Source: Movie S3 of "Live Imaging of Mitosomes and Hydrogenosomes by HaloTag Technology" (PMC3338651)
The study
The authors put HaloTag, a protein tag that binds added fluorescent ligands covalently, into two anaerobic parasites, Giardia intestinalis and Trichomonas vaginalis. GFP is hard to use in such cells because its fluorophore needs oxygen to form.

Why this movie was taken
It is the live fluorescence recording of T. vaginalis (strain T1) carrying a plasmid that expresses frataxin, used as a marker protein of hydrogenosomes (mitochondria-related organelles), fused to HaloTag. Cells were incubated for 30 min with the TMR HaloTag ligand (red), washed, incubated for a further 60 min, and mounted in 2% low-melting agarose in PBS to slow these fast-moving cells. Single panel, red channel only; a separate movie shows the same field in Nomarski contrast. The cell outline and nucleus are not labelled. Widefield or confocal is not stated. Images every 10 s, 60 frames (about 10 min if none are missing), played at 2 frames per second. No clock or scale bar in the frames shown.

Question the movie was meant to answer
Where is the TMR signal in a living cell, and what happens to it over time?

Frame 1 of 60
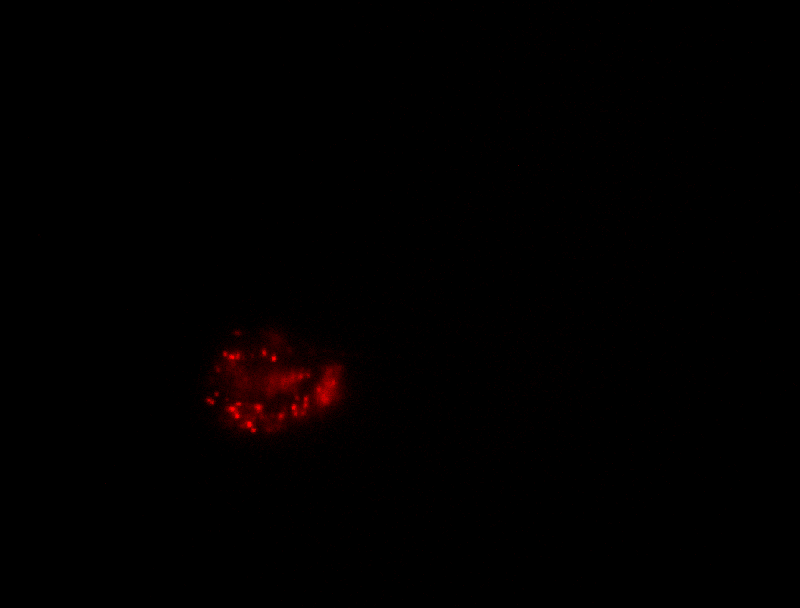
This is a living *Trichomonas vaginalis*, a flagellated parasite whose hydrogenosomes take the place of conventional mitochondria. In other work, these double-membraned organelles have been shown to turn pyruvate or malate into acetate, CO2 and hydrogen, making ATP by substrate-level phosphorylation without oxygen. Their key enzymes and ferredoxin need iron-sulfur clusters, which frataxin helps assemble. Frataxin is made in the cytosol and imported, so the HaloTag fusion should be carried into the hydrogenosome matrix. TMR binds the tag covalently, and because free ligand was washed away, the movie should mostly follow protein already labelled, testing where it sits and whether its carriers move.

At the start, the fusion is concentrated in some two to three dozen discrete puncta, as expected for separate hydrogenosomes rather than a connected network. Many lie singly, in pairs or in short rows toward the cell's periphery; close pairs could be neighbours or dividing organelles, and one frame cannot tell. Signal also fills a broad patch at one end and an elongated central zone, each with a few puncta embedded. These are probably crowded or out-of-focus hydrogenosomes, but unimported fusion or retained ligand remains possible. The dim gaps may be nucleus or vacuoles, neither of which is labelled.

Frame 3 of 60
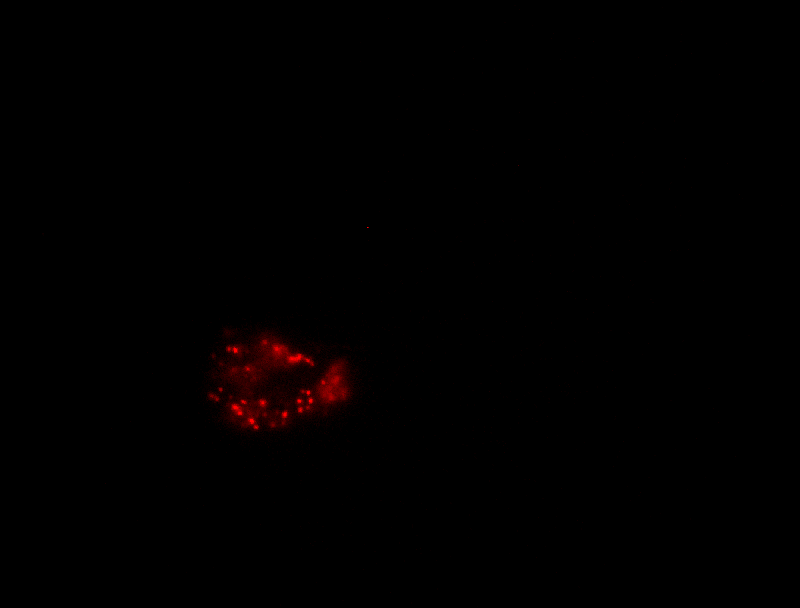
The cell's interior rearranges on one side only, and most of the change comes in the second 10 s step. The hydrogenosomes along the opposite flank keep their arrangement and drift together by a small amount, so they seem held in place by the surrounding cytoplasm rather than diffusing freely. Their close pairs neither separate nor merge in these 20 s.

The hazy central zone gives way to a larger dim region, while a row of sharp puncta appears along its margin. This supports the earlier guess that some of the haze was out-of-focus hydrogenosomes. Probably the flexible cell shifted its contents, pushing these organelles sideways and into focus around an unlabelled body such as the nucleus or a vacuole; cell rolling or a focus change could contribute. In other work, hydrogenosomes often line the costa and axostyle, so the row may follow such a skeletal element, but neither is labelled.

The end patch widens but stays diffuse, so its identity remains open.

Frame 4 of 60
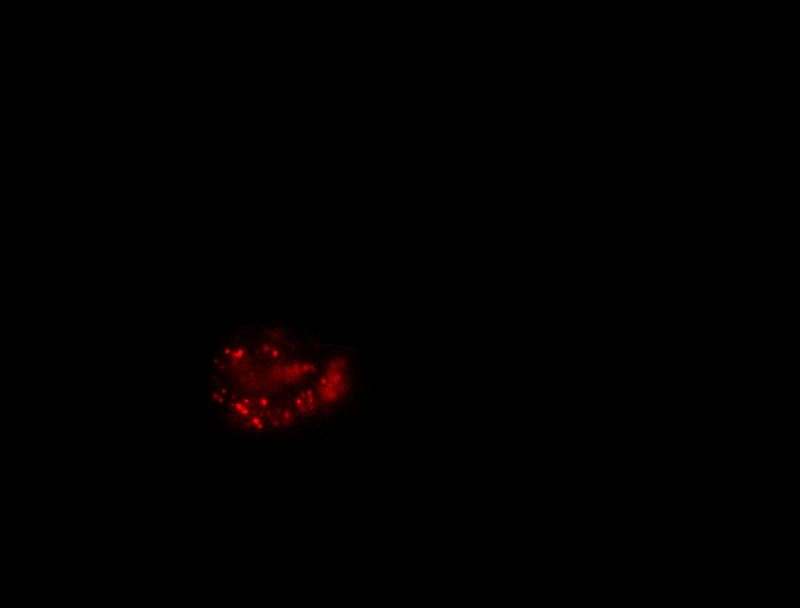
The cell's interior swings partly back within 10 s, so the rearrangement in the last note was largely a reversible displacement. The row of hydrogenosomes that had lined the dim region moves inward and blurs into a hazy band, keeping its tapered tip, while the dim region shrinks. Protein import or release would hardly reverse this fast, so the same organelles are more likely leaving focus as they move, which strengthens the out-of-focus reading of the central haze. A nucleus or vacuole could still occupy the gap, with the row now carried over or beside it. In the companion Nomarski movie of the same field, the undulating membrane lies along this side and changes shape from frame to frame while the rest of the cell outline changes little. Its flexing could therefore push on the contents beneath it, but neither movie reports the force.

The opposite flank again drifts with its pairs intact. Near the end patch, most of a small hydrogenosome cluster blurs while one member stays sharp, suggesting a local tilt or shift in depth rather than a uniform focus change. The patch narrows slightly but remains diffuse, with one punctum still at its inner edge.

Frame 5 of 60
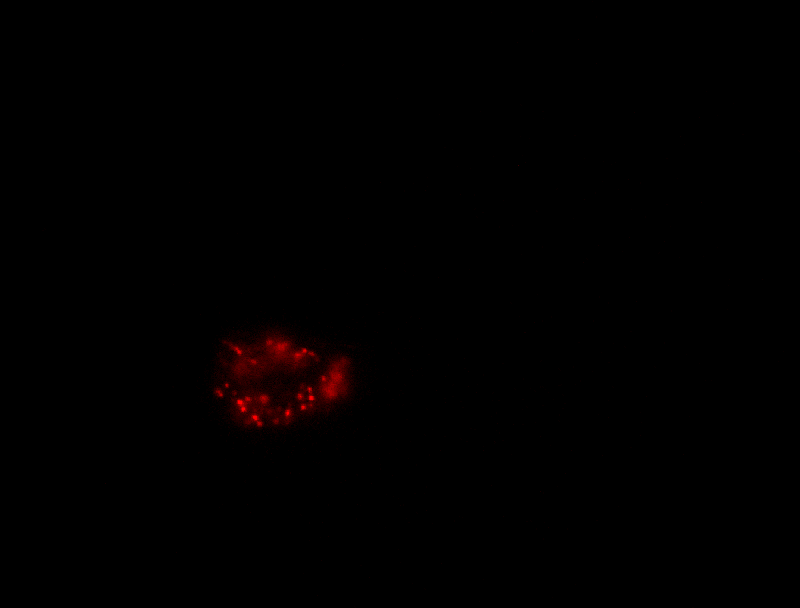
The cell's mobile side swings outward again within 10 s, so this region is moving back and forth rather than settling. The hazy central band shifts toward the margin and resolves into a short row of hydrogenosomes, still ending in the same tapered tip, and the dim region reopens in nearly the same place. That repeatability fits an unlabelled body such as the nucleus sitting there and being uncovered each time the row moves out. Flagellar or undulating-membrane beating may drive the swing, but both probably beat far faster than one image per 10 s, so the true rhythm is unknown.

On the same side, a clump of hydrogenosomes becomes a thin streak, either organelles lined up or motion during exposure. The small cluster near the end patch sharpens into several separate puncta, so its earlier blur was defocus, not lost protein. On the opposite flank, one close pair pivots slightly without clearly separating. The end patch barely changes.

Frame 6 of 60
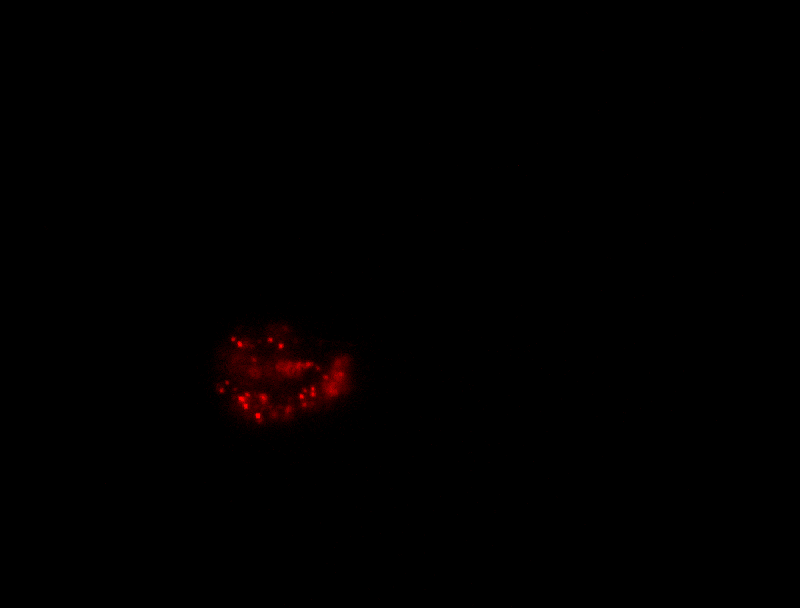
The cell's mobile side swings inward again, its second visible return, so the hydrogenosomes here are still being carried back and forth as a group. The row moves away from the margin and its broad end blurs into a band, while its tapered tip persists, as if these organelles are tethered together or packed along a shared support, perhaps the costa or axostyle. The central dim region narrows as the band moves in, which fits displacement of the cell's contents but does not rule out a nucleus there.

The streak on this side is replaced by two separate puncta along much the same line, favouring lined-up or motion-smeared hydrogenosomes over one tubular organelle. Beside them, a hazy marginal clump gives way to two sharp puncta, probably through a change in depth.

On the opposite flank, one member of a close pair dims while its partner stays bright, more likely tilt than protein loss. The end patch shows slightly more internal texture, consistent with crowded hydrogenosomes, but remains unresolved.

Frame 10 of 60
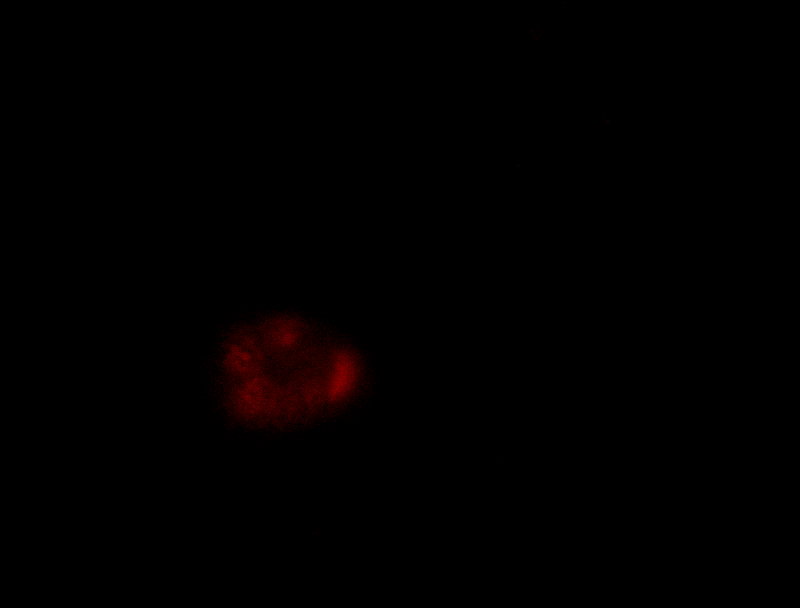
The cell's contents stay nearly settled for 30 s, then every hydrogenosome goes out of focus at once within one 10 s step. Before that, the mobile side makes only small shifts: the central row of hydrogenosomes tilts and partly returns, keeping its taper, and two puncta near that margin draw closer without fusing. The large swings were therefore intermittent. The opposite flank keeps its clusters, so these hydrogenosomes hold their neighbours for at least this long.

The sudden loss of every sharp punctum is most likely a change of the microscope's focus rather than an event in the cell. In the companion Nomarski movie the cell stays sharp and intact at this frame, with almost the same outline and granules as 10 s before. The two images may not be simultaneous, so a brief shift in depth cannot be excluded. Rupture of all hydrogenosomes with release of the fusion is unlikely: the haze remains patchy, roughly where clusters lay, and a central region stays dim. The same Nomarski frame shows a smooth oval body, probably the nucleus, in that dim centre. The end patch is now the brightest area, but it becomes smoother and still resolves no organelles, so retained ligand or unimported fusion there remains possible.

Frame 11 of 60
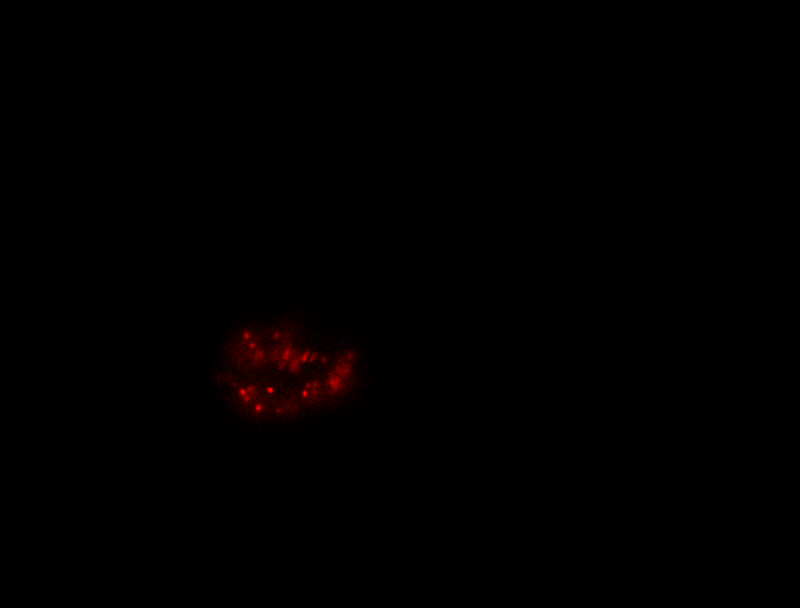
The hydrogenosomes come back as sharp puncta within 10 s, so they were intact and the fusion was still inside them; the preceding blur was a loss of focus, and mass rupture can be set aside. The image has probably settled at a different depth, because about a third fewer puncta are sharp than just before the blur, while the cell outline in the companion Nomarski movie is little changed. The missing puncta are therefore more likely out of focus than emptied of protein.

The organelles now form two loose bands flanking an elongated dim region, one a row running toward the end patch and the other mostly separate bright puncta. Most individual hydrogenosomes cannot be matched across the blurred frame, and a new depth would change the layout without any organelle travelling. Several in the row are stretched along the same slant while those in the other band stay compact, which suggests local movement during exposure; elongated or dividing organelles are possible but less likely to share one direction.

The end patch now breaks into lumps, with a small spot at its tip. This favours crowded hydrogenosomes there, though some diffuse signal remains unexplained.

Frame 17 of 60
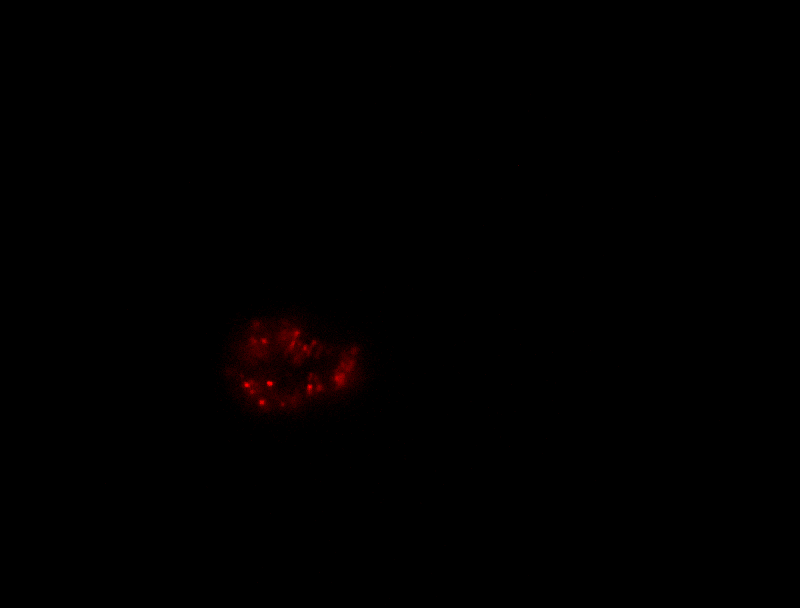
The cell again rocks one side while holding the other: over this minute, the mobile row of hydrogenosomes swings outward, returns inward, stays there for about 20 s, then swings out again. The central dim region widens and narrows with it. Many of these organelles stretch along a common slant, roughly in the swing direction, but some look compact in between. This strengthens the case for motion during exposure over stable tubules or synchronous division. Flagellar or undulating-membrane beating remains the probable driver.

The opposite flank and end patch drift together, with most neighbours keeping their spacing, so they behave as one mechanically coupled piece of cytoplasm. One bright hydrogenosome there is an exception: over the last 40 s it gradually slips toward the cluster farther from the end patch. This could be loose tethering, slow transport or local flow.

The puncta stay bright, with no sign that the fusion is leaking out. The end patch keeps its lumps, which suggests a stable grouping, though diffuse signal remains.

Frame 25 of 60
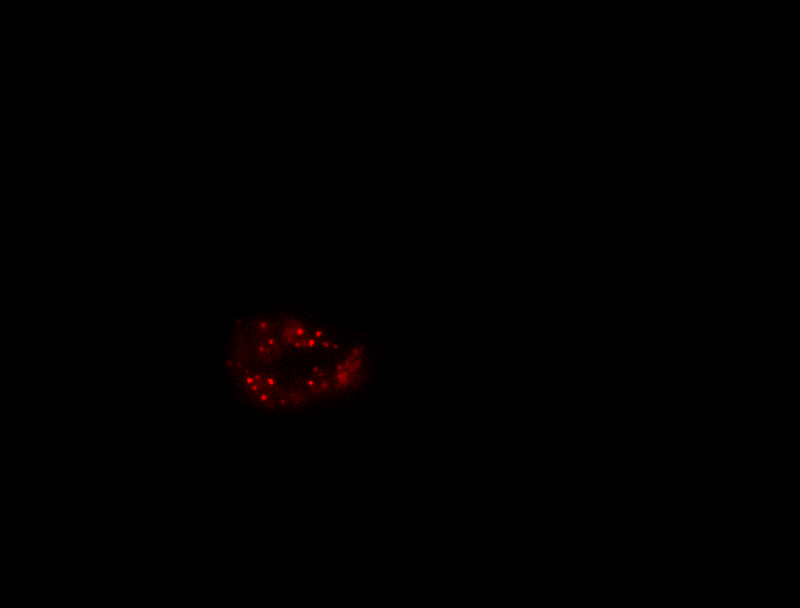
The cell keeps swinging its mobile row of hydrogenosomes between two recurring arrangements. Over these 80 s the row goes inward and out again three times, widening the central dim region each time it goes out, and in the last 30 s it reverses at every 10 s step. The true movement could therefore be faster than the images can follow. The row returns with nearly the same pattern of neighbours, so these organelles are carried as a group on flexing cytoplasm or a shared support rather than travelling separately. Here they are mostly compact at the two extremes and streaked in between, strong evidence that the streaks are motion during exposure.

On the steadier flank, the bright hydrogenosome keeps slipping for another 20 s, until its gap to the neighbouring cluster has narrowed by about a third, then the gap partly reopens. This favours loose tethering or local deformation over steady directed transport.

The end patch stays in place, with a clearer punctum at its inner edge, consistent with crowded hydrogenosomes. The fusion remains in discrete puncta, with no clear fusion or division.

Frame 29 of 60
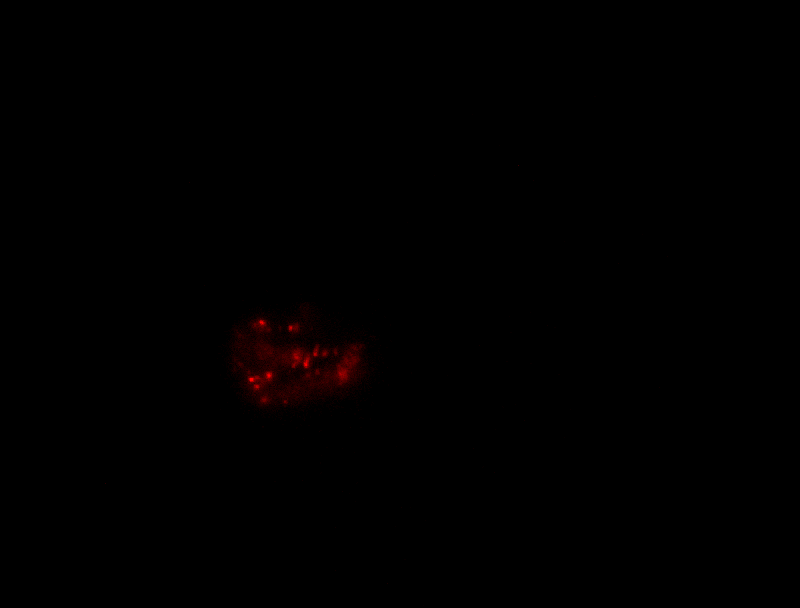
The cell swings its mobile row of hydrogenosomes inward in the first 10 s, then holds it near that position for about 30 s, so it again pauses between large swings. The central dim region narrows as a new gap opens between the row and a few hydrogenosomes left at the outer margin. The swing therefore carries an internal strip of cytoplasm, perhaps on a skeletal support, rather than that whole side of the cell.

While held inward, the row's organelles are streaked to varying degrees, so the cell still makes small, fast movements there between swings. Organelles on the steadier flank stay compact, which keeps the movement local. Flagellar or membrane beating is a likely source but is not seen here.

On that flank, the bright hydrogenosome nearest the end patch fades within about 20 s, and another at the far end blurs by the last frame. Nearby puncta stay bright, so these two probably shifted in depth rather than lost their fusion protein. The end patch is little changed.

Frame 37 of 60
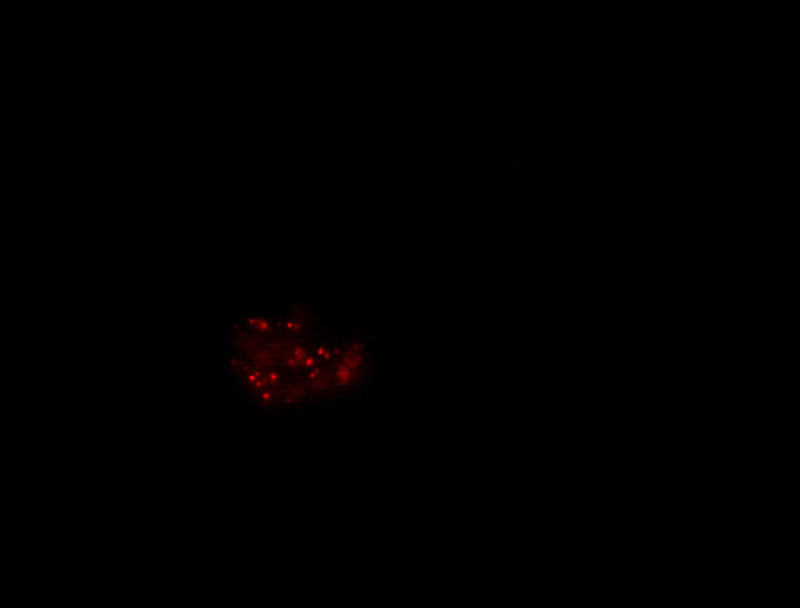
The cell makes two clear outward swings of its mobile row of hydrogenosomes, after a first partial one in which the row streaks. The first is held out for at least 10 s and returns in one step; the second lasts for one image only, and the row then rests inward for the last 10 s. The dim region widens with each swing. In the companion Nomarski movie of the same field, a smooth oval body lies there during the first full swing, so this is probably the nucleus. After each excursion the row recovers nearly the same neighbour pattern and the gap to the marginal group, which supports an elastic displacement rather than lasting reorganization.

Two hydrogenosomes between the row and the end patch are sharp from the middle of this period onward. Their spacing follows the swings: it is about twice as wide when the row is out as when it is in, because the nearer one moves partway with the row while the other hardly moves. The strain therefore seems graded across this region rather than ending at a sharp boundary. One may be the organelle that faded earlier, but its identity is uncertain.

The far-end hydrogenosome that had blurred becomes sharp and bright again, supporting a depth shift over loss of fusion. The row also blurs briefly and then recovers as compact puncta. The end patch is essentially unchanged.

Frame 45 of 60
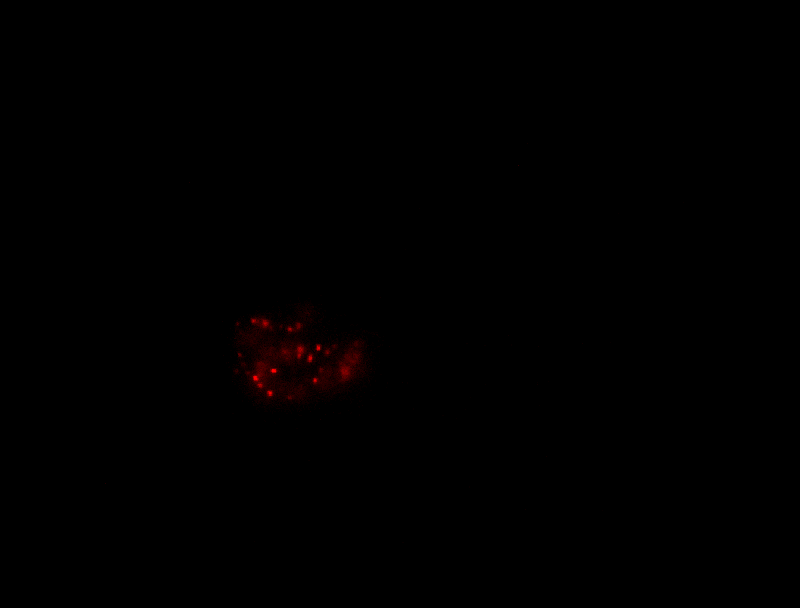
The cell makes one more outward swing of its mobile row, begun after at least 10 s of rest inward, then holds it out for at least 10 s before most of the return occurs in a single step. The row's hydrogenosomes stay fairly compact while held outward, and the marginal group reappears across the same gap on return, so this is again elastic displacement. By the end the row is slightly streaked, indicating renewed small movement.

Not everything springs back. The close pair between the row and the end patch opens up during the swing and stays apart afterward, with one member dimming, probably through depth. These are more likely neighbours separated by local cytoplasmic strain than a division, since no constriction is seen and a faint third punctum makes identities uncertain. On the steadier flank, one bright hydrogenosome edges toward the centre relative to its neighbours, again suggesting loose tethering.

The fusion remains in bright puncta, and the end patch barely changes.

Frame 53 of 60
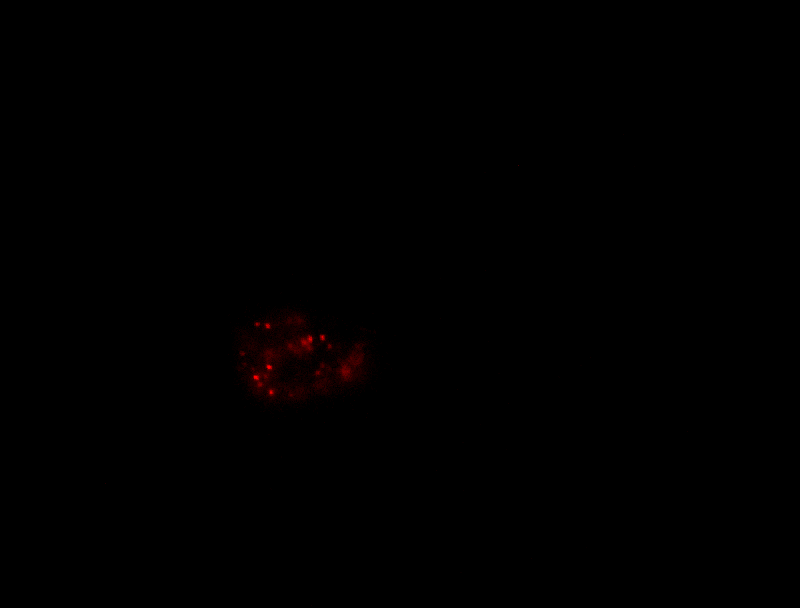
The cell swings its mobile row of hydrogenosomes outward again, with most of the travel in the first 10 s and more over the next 20 s, until the row nearly reaches the marginal group. It then recoils in one 10 s step and rests inward for about 30 s before starting a smaller outward swing. The dim region opens into a rounded shape and narrows again, as before. In the companion Nomarski movie, a smooth oval body, probably the nucleus, lies in this region when it is open, so the row seems to move aside from it rather than around an empty space.

The two hydrogenosomes between the row and the end patch also shift outward, by roughly 40% as much, again as expected if the strain is graded. As the row recoils they draw closer together, so the separation seen earlier was at least partly reversible and is poor evidence for division.

On the steadier flank, the bright hydrogenosome slips toward the far-end cluster by about a fifth of their spacing as the row recoils, and stays closer. This local rearrangement does not clearly spring back, so loose tethering, local flow or slow transport all remain possible. One hydrogenosome near the end patch dims late, probably through depth, while others stay bright. The end patch is unchanged.

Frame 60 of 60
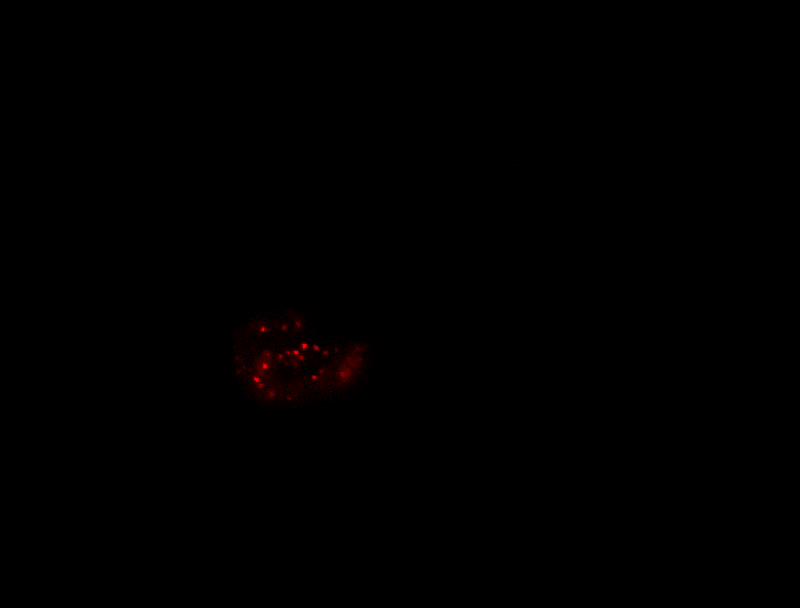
The cell draws its mobile row of hydrogenosomes inward over about 20 s, then makes only smaller swings. The central haze and clump resolve into a chain of at least six puncta, so much of that haze was out-of-focus or crowded organelles. A second, fainter line of puncta comes into view beside the chain and joins one end of it in a hook; the chain then streaks and returns to compact puncta. This could be a chain that bends, or two neighbouring lines of organelles at different depths. Two lines would fit hydrogenosomes arranged along a support such as the costa, which in trichomonads carries the undulating membrane and is described as non-contractile [PMC13071381], so a costa-associated row remains possible but unlabelled.

The hydrogenosome near the end patch that dimmed earlier brightens again, supporting a depth shift. Two more emerge from haze in the marginal group, while one on the steadier flank blurs in the last 10 s, probably also through depth.

At the movie's end, the fusion remains in separate puncta, without clear leakage, fusion or division. The cell's total signal is now about a third of its starting value, after a steady decline most likely due to bleaching, yet puncta hold a larger share of what remains, the opposite of what release into the cytosol would give. This supports stable retention in organelles moved mainly by deformation of the cell's contents, though without a second marker their identity rests on frataxin. The end patch remains partly diffuse and unresolved.

